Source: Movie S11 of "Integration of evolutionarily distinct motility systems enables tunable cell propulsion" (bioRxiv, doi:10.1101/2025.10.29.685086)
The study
This soil bacterium moves on surfaces with two machines, gliding (A) and type IV pili-driven twitching (S). The authors track single cells of strains with one or both machines and vary extracellular calcium.

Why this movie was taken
It shows the A⁻S⁺ strain (ΔaglQ ΔfrzE). ΔaglQ inactivates the gliding motor, leaving pili; ΔfrzE abolishes directional reversals. Cells sat on a chitosan-coated coverslip in a microfluidic chamber, in buffer with added CaCl₂. Six labelled panels: top row 0, 0.4, 0.7 mM; bottom row 0.9, 2, 4 mM. These are tracking displays from phase-contrast imaging, not fluorescence. Rod shapes are cells, apparently segmentation masks with arbitrary colours per cell (not stated). Lines are paths of the leading pole, lagging pole and cell center, coloured by time. Tracked every 1 s; played at 50 frames per second, about 50× real time. No clock or scale bar is visible. Whether panels show the same cells is unsure.

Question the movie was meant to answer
How do cells with only the pili system move, if at all, at each calcium concentration, and what paths do their poles and center trace?

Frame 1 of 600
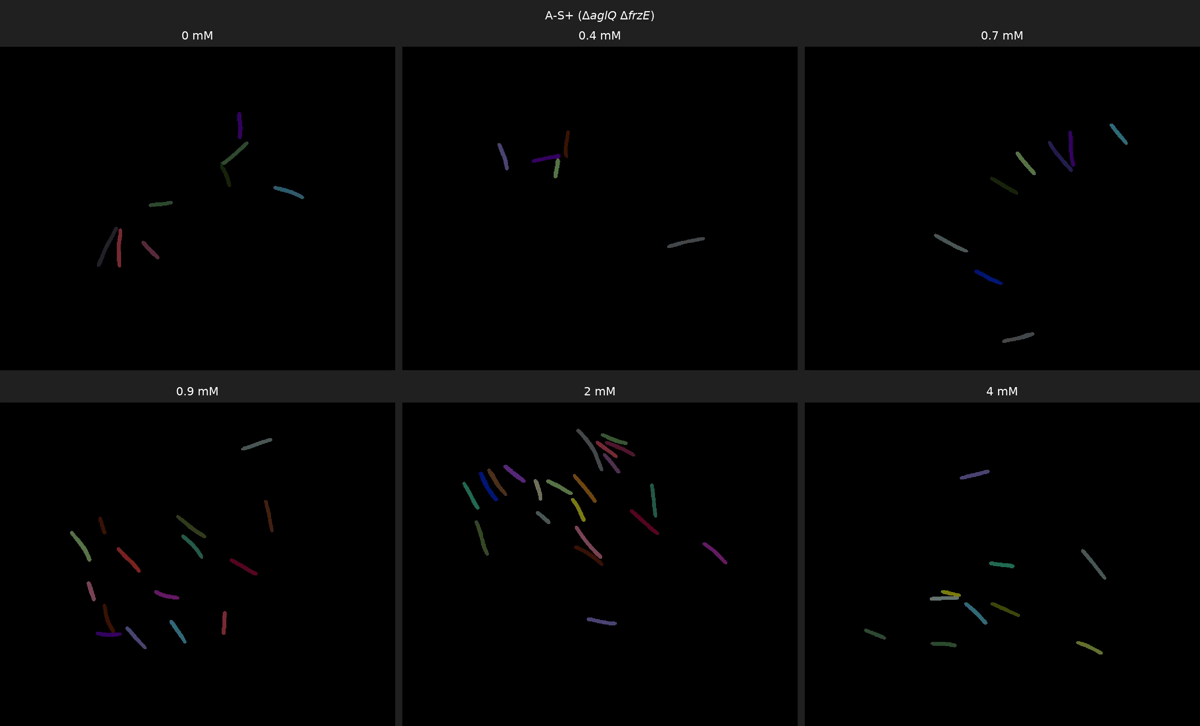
These are single *Myxococcus xanthus* cells, flexible rods that have to pull themselves along because the gliding motor is disabled by ΔaglQ. What remains is the type IV pilus machine. From work on wild-type cells, pili assemble at the leading pole, extend, stick to a surface or to exopolysaccharide, and retract, with PilB powering extension and PilT retraction, so the cell body is hauled forward pole first. The Frz pathway normally prompts the cell to swap its leading and lagging poles. With ΔfrzE, each cell should keep one pole in front, so pole paths can be read as the output of a single, fixed-end engine.

The experiment asks whether this engine can move isolated cells on chitosan, whose amino sugars may offer pili an anchor, and how calcium changes that. Calcium could act on pilus assembly, tip adhesion, retraction, or attachment of the cell body; tracks alone may not separate these.

At this moment the cells lie in scattered orientations, many alone and a few touching, some gently bent. No paths have yet accumulated, so neither movement nor leading pole can be read. More cells are tracked at 0.9 and 2 mM, but that may reflect field choice or seeding rather than calcium-dependent adhesion.

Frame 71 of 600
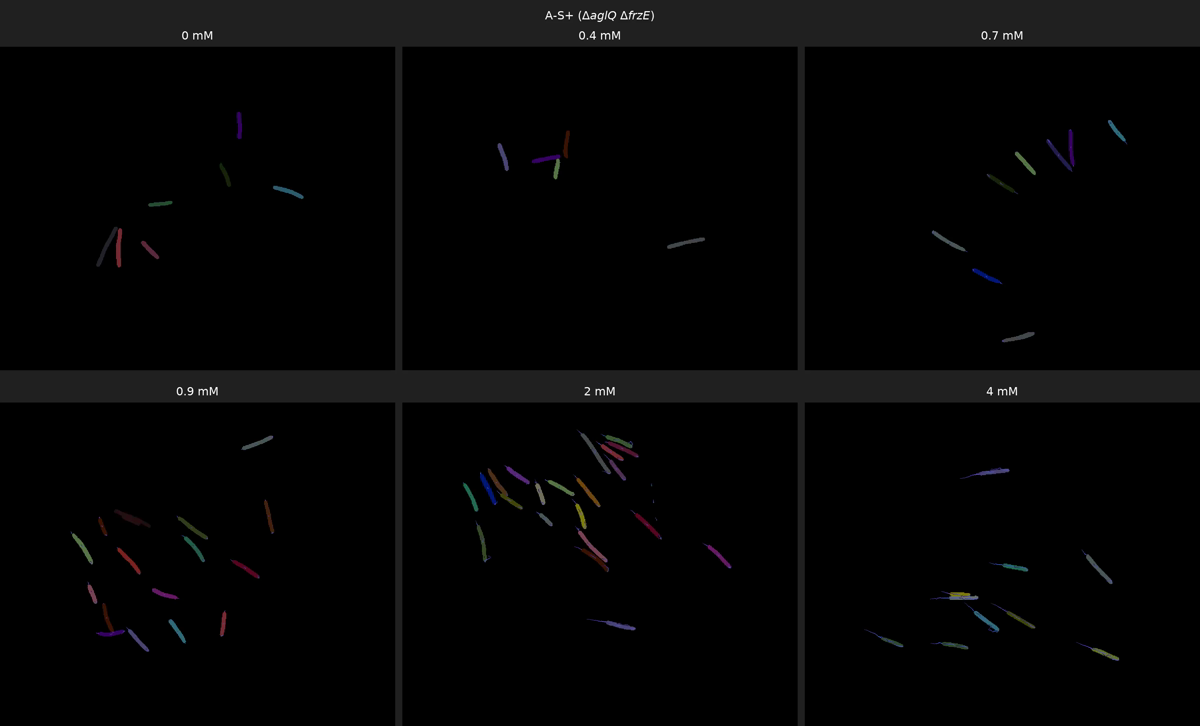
Pili-only cells are now moving, and how far depends on the calcium panel. Over about 70 s, every tracked cell at 4 mM advances along its long axis, most by half to three-quarters of a cell length and the extremes by about a quarter and nine-tenths, leaving short, nearly straight paths behind its lagging pole. No cell swaps ends, as expected without FrzE. At 2 mM one isolated cell keeps pace while most creep; at 0.9 and 0.7 mM shifts are slight, and at 0.4 mM and below absent. Calcium probably helps pili grip and pull, or loosens the body's hold on chitosan.

The 4 mM cells share a heading, however, which independent pilus engines should not do. Flow or drift may contribute, although differing speeds and travel along each cell's own axis argue against uniform stage drift.

One cell at 0 mM and one at 2 mM are missing from the tracking. Another 2 mM cell dropped out and came back in place during this interval, so these are probably gaps in detection rather than cells letting go. New cells at 0.9 and 2 mM appear in mid-field and may have landed or just been picked up.

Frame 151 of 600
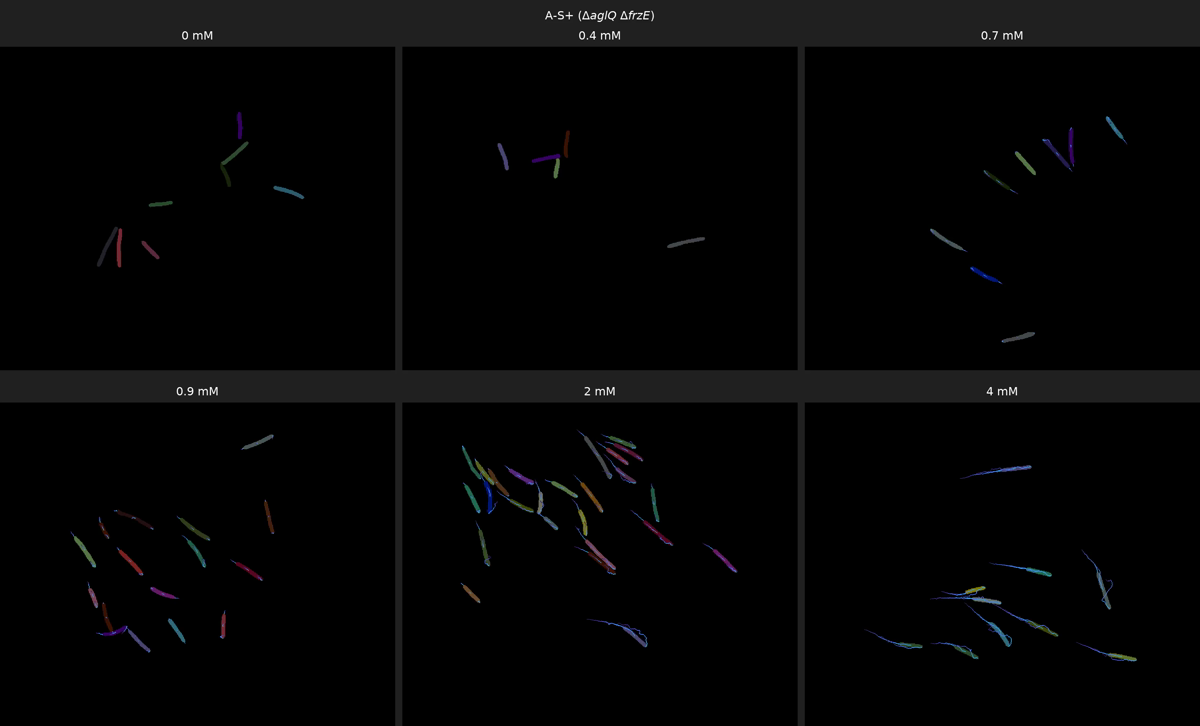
Cells at 4 mM calcium keep advancing, and now they steer. The pole in front swings sideways while the rear pole follows a smoother path: the cell at the upper right throws its front to one side, bends as it comes back, then heads off at a steeper angle. A front end that is only loosely held, and pulled by pili anchored at varying angles, would probably do this, with the flexible body dragged behind. Two touching cells also part as one moves ahead and the other pivots. This favours a pull at the leading pole over simple drift, though flow could still bias the shared heading.

At 2 mM the isolated cell turns in the same way, and the others creep slightly faster than before. Three more cells appear at 2 mM at the edge of the tracked area, so they probably crawled in rather than landed. At 0.9 and 0.7 mM most cells inch along their own axes by roughly a tenth of a cell length, and one 0.7 mM cell has already bent its front sideways, which hints at weak pilus pulls there too. Cells at 0 and 0.4 mM have not moved. No cell exchanges its leading and lagging poles.

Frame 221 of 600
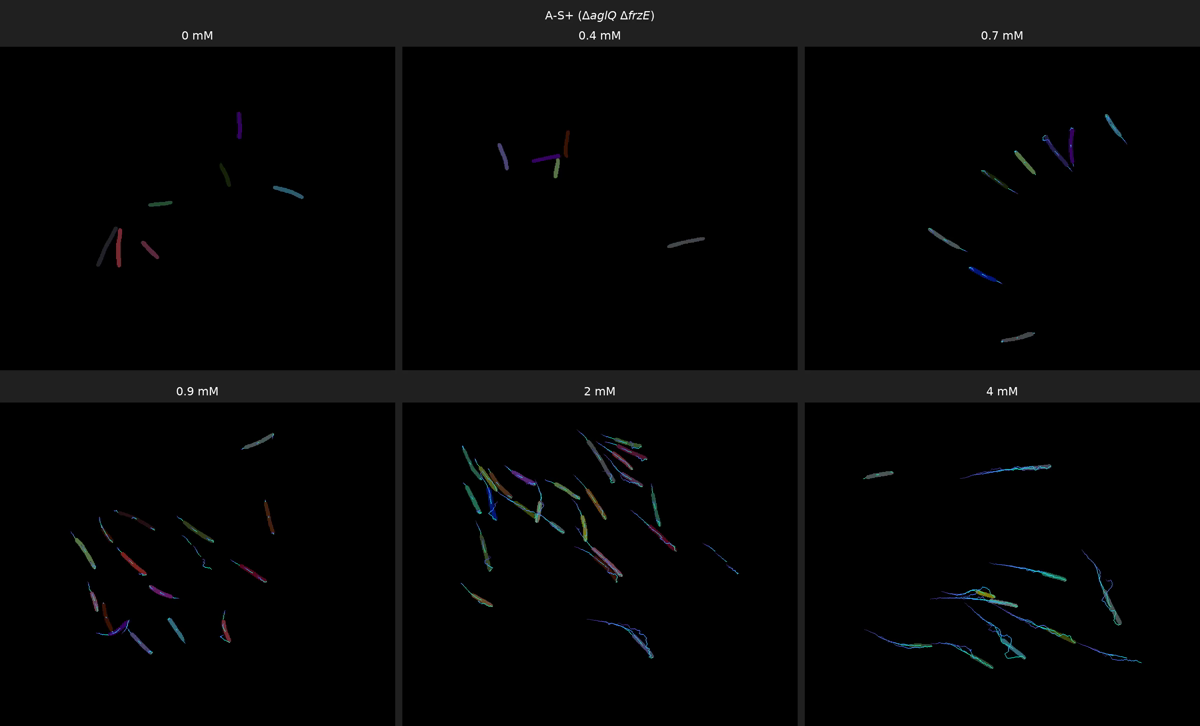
Calcium-supported pulling at 4 mM continues at a steady pace, about half to three-quarters of a cell length in these 70 s, while some leading poles wander widely. One cell swings its front sharply to one side, then back, leaving a looped front-pole path while its rear follows a smoother line. The cell that had pivoted away from its neighbour tips its front back toward it. Pili at one end probably attach and let go at different angles, so sideways pulls, or slack between pulls, turn a weakly anchored front. Contact with a neighbour could also guide realignment.

At 2 mM the isolated cell continues and others creep, some with jittery front paths. Cells at 0 and 0.4 mM stay put. At 0.7 mM most cells creep along their own axes, opposite to the 4 mM heading, but by unequal amounts, and one draws a small loop with its front pole. Drift of the field would shift all cells alike, so weak pilus pulling is the likelier cause. No cell reverses.

The cells lost at 2 and 4 mM had reached the edge of the tracked area and probably crawled out of it. The new 4 mM cell appears at the opposite edge, so it probably crawled in. The gaps at 0 and 0.9 mM lie in mid-field and are more likely missed detections.

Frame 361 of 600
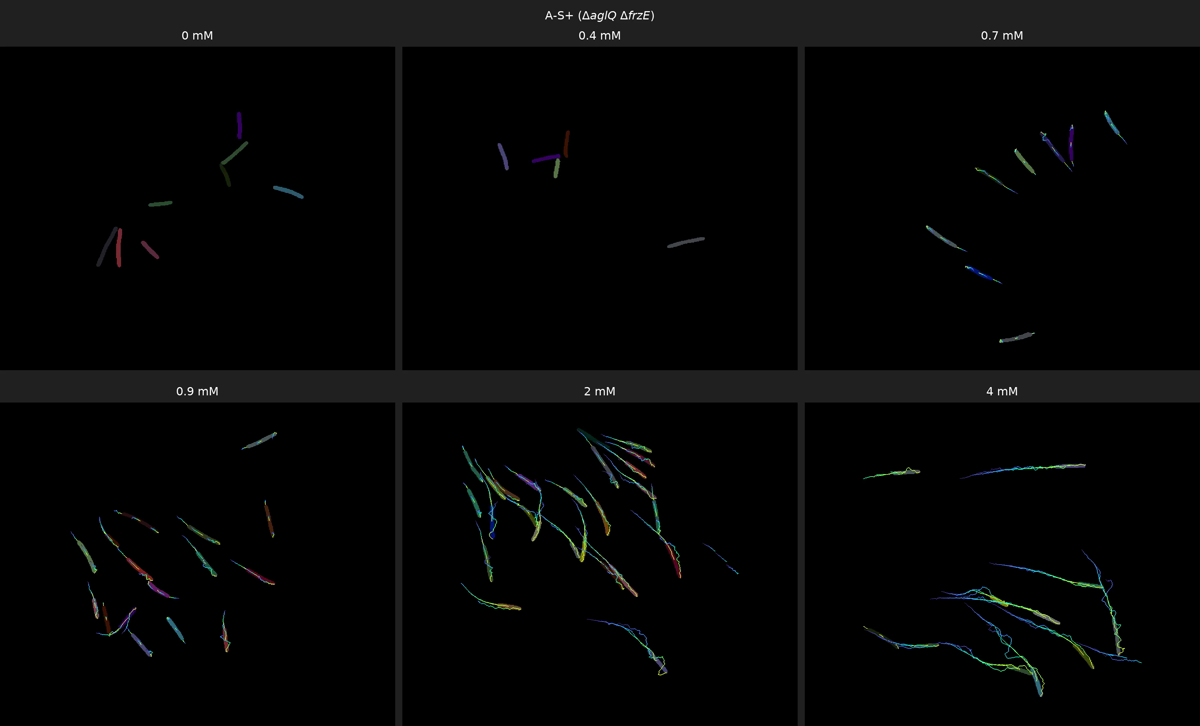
Pili-driven travel now shows clearly below 4 mM. At 2 mM, over about 140 s, cells that had been creeping keep going a little faster, most gaining a quarter to a full cell length, and several bend into steeper headings. At 0.9 mM several cells gain a quarter to about half a cell length. One of them curves away from the common heading, and another creeps the opposite way, which flow alone would not produce. Rising calcium probably makes productive pilus pulls, or release of the body from chitosan, more frequent in more cells.

At 4 mM the newcomer gains roughly a body length, while most established cells gain about one to nearly two. Leading poles zigzag over straighter rear paths, consistent with successive pulls at different angles. One established cell has almost stopped, and a second newcomer moves in from the edge along the path that cell left, so even at this calcium level pulling is uneven. A shared directional bias persists, so flow may still contribute.

Cells at 0 and 0.4 mM stay fixed. Those at 0.7 mM creep by up to about a quarter of a cell length, and several now kink their front poles over straighter rear paths, a weak version of the pattern at higher calcium. I see no clear reversal.

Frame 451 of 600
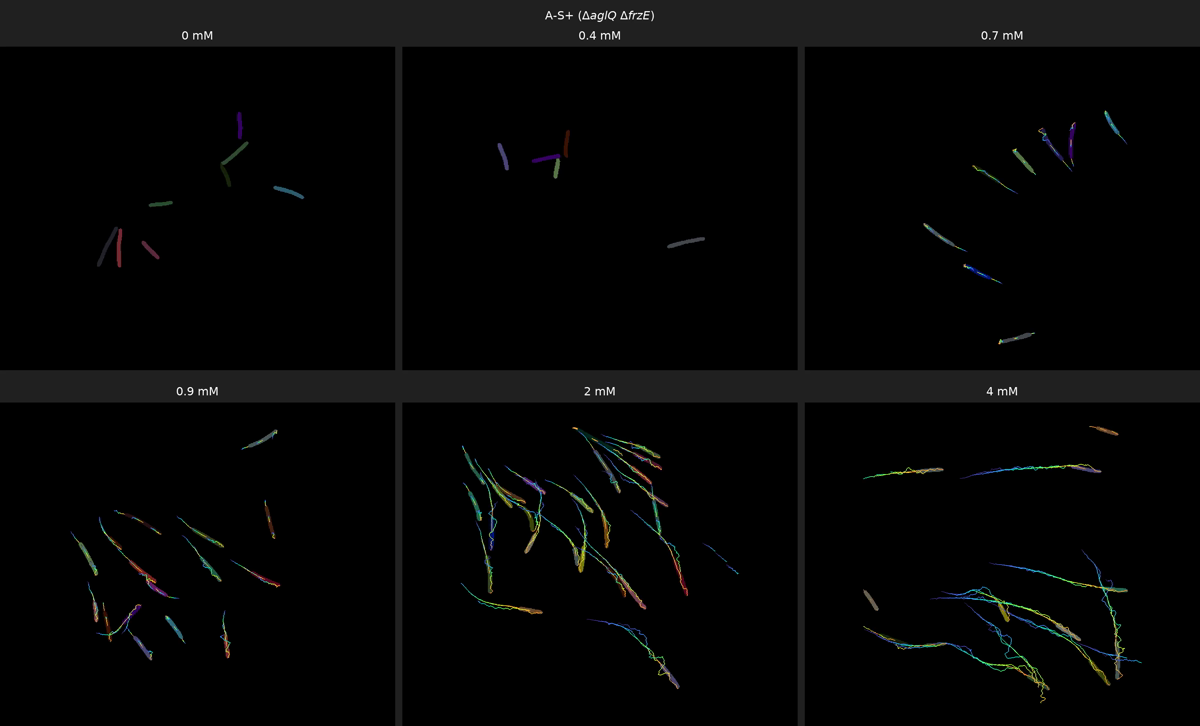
Pili-only cells at 2 and 4 mM calcium keep travelling, and over these 90 s sideways swings of the front again give way to forward progress. The isolated 2 mM cell, whose leading pole had just traced a hooked excursion, straightens and moves on. That fits a pilus pull letting go and a better-aligned one taking over, though pili are not visible here. At 4 mM the upper-left cell gains about 0.8 of a cell length. The cell ahead of it advances about half as far and tips its front to a new angle. One cell crosses a neighbour's old path without turning to follow it, while the second newcomer still lies along an old path, so following a trail is possible but not obligatory.

Two more cells appear at 4 mM, both at the edge of the tracked area. They probably crawled in with their pili already pulling; the upper one has moved on by about a fifth of its length, the lower one hardly yet. A cell that had reached the lower edge drops out, probably by crawling out of the tracked area.

Cells at 0.9 mM mostly inch or jitter. Those at 0.7 mM creep at a similar or slightly slower rate, with fronts that hook and zigzag while the rears trail smoothly, so they too are probably being pulled weakly. Cells at 0 and 0.4 mM remain fixed. No cell clearly reverses.

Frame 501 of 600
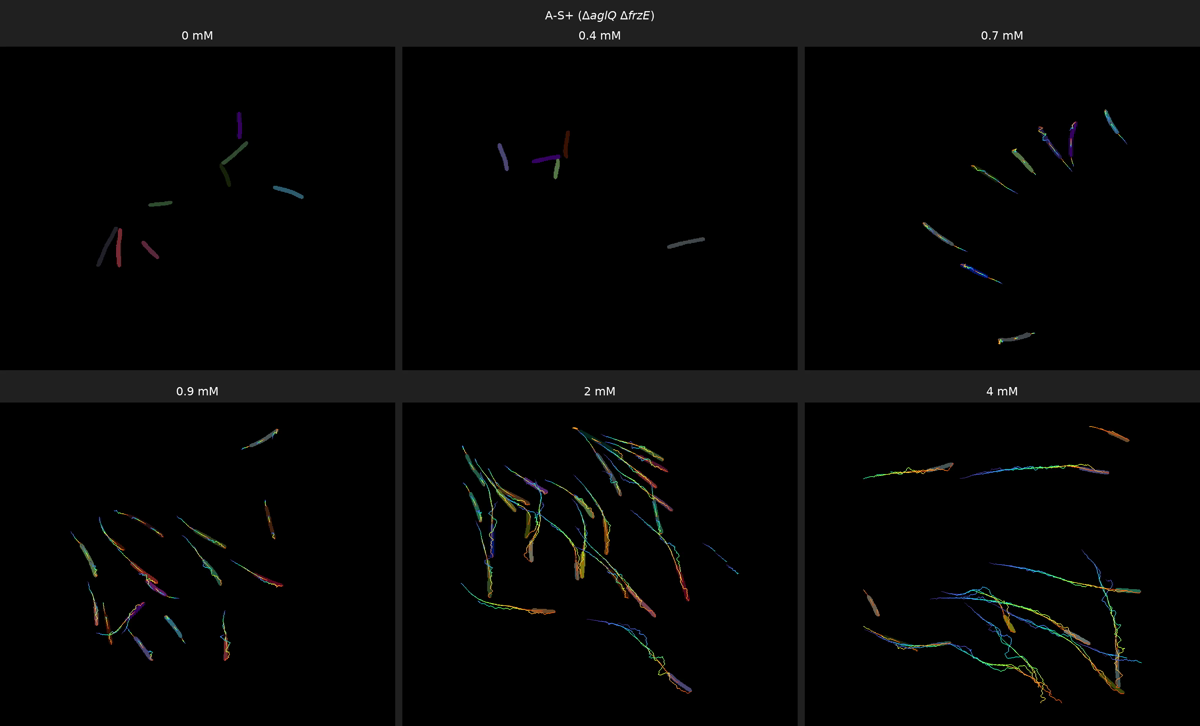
The two cells that recently came into the tracked area at 4 mM calcium keep travelling, each mostly along its own axis, the upper one by a little over half a cell length and the lower one by about a quarter. Their motion resembles that of established cells, most of which gain about a quarter to a half of a cell length over these 50 s. Because they probably entered already moving, they do not show how long pili take to engage after landing. Two cells that approached at different angles now bring their fronts together near the same spot, though it is too early to say whether they will align. Another has reached the lower edge and probably crawled out of the tracked area.

At 2 mM, one cell in the middle of the group swings from a slanted to a near-upright posture as it creeps on, and the isolated cell veers to a shallower heading. Both fit pulls from changing anchor points. The newcomers share the common heading, so a flow bias remains possible.

Cells at 0.9 and 0.7 mM each advance by only about a tenth of a cell length or less, with fronts still shifting sideways at 0.7 mM. Those at 0 and 0.4 mM stay fixed. No cell clearly reverses.

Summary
With AglQ-driven gliding disabled, these *M. xanthus* cells must rely on type IV pili, which are known to extend from the leading pole, attach and retract to haul the body. The pili are not visible here, so their action is inferred from pole paths. By 70 s every tracked cell at 4 mM calcium was advancing along its long axis, and the typical pace then stayed near half a cell length per minute, although one cell nearly stopped. Most 2 mM cells crept from the start and sped up from about 0.13 to about 0.25 lengths per minute. Cells at 0.9 mM and 0.7 mM crept at roughly 0.03–0.1, and those at 0 and 0.4 mM stayed fixed. Leading poles swung sideways while rear poles followed smoother paths, probably as pili gripped and released at different angles. By 500 s the uppermost original 4 mM cell had travelled about four cell lengths and the isolated 2 mM cell about three and a half. I saw no clear reversal, as expected without FrzE.

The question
Largely. Isolated pili-only cells travel on chitosan at 2 and 4 mM calcium, move slowly at 0.9 mM, creep at 0.7 mM, and do not move at 0 or 0.4 mM. Frame 71 gives the first contrast; frames 151, 221, 361 and 501 show it growing. In moving cells the leading pole zigzags or loops, the lagging pole follows a smoother path, and the body advances pole first. The same pattern, in miniature, marks the 0.7 mM cells, so pilus pulling probably begins between 0.4 and 0.7 mM and becomes efficient near 2 mM. One field per concentration, few cells at low calcium and a shared heading limit precision. Many gains and losses of cells happen at the edge of the tracked area and say nothing about attachment. The movie cannot show whether calcium acts on pilus number, grip or body adhesion. In other work on a strain reduced to one PilY1 set, added calcium raised the amount of pili and stabilised their tip complex (PMC8833165); the study's own simulations instead let pilus binding last longer as calcium rises.

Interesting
First, low-calcium cells stay on the surface without even jittering, so failure to attach does not explain their immobility. An overly tight hold is not a full explanation either, because the gliding-only strain in the companion movie still advances about 0.1 cell lengths per minute at 0.4 mM. Loss of a productive pilus pull is the simpler guess. Confident of the observation, not the cause. Test: label pili, measure detachment force, substitute magnesium, and compare ΔpilA cells lacking gliding across calcium levels.

Second, most moving cells at 2 and 4 mM share a heading, while 0.7 mM cells go roughly the opposite way. Gliding-only cells also share headings within fields at 0.7 and 0.9 mM, so pili are not needed for the bias; flow may orient cells. It does not simply carry them, since a few 0.9 mM cells go against or across the majority. Confident of the bias, unsure of the cause. Test: stop or reverse flow and track fixed beads.

Third, at 0.7 mM the front pole is already restless while the cell hardly travels: its sideways wobble is about three times that of the rear, whereas both ends are still at 0 and 0.4 mM. Pili may begin to tug before their grip lasts long enough to haul the body. Tentative, from eight cells or fewer. Test: step calcium up and down on the same cells while imaging their pili.

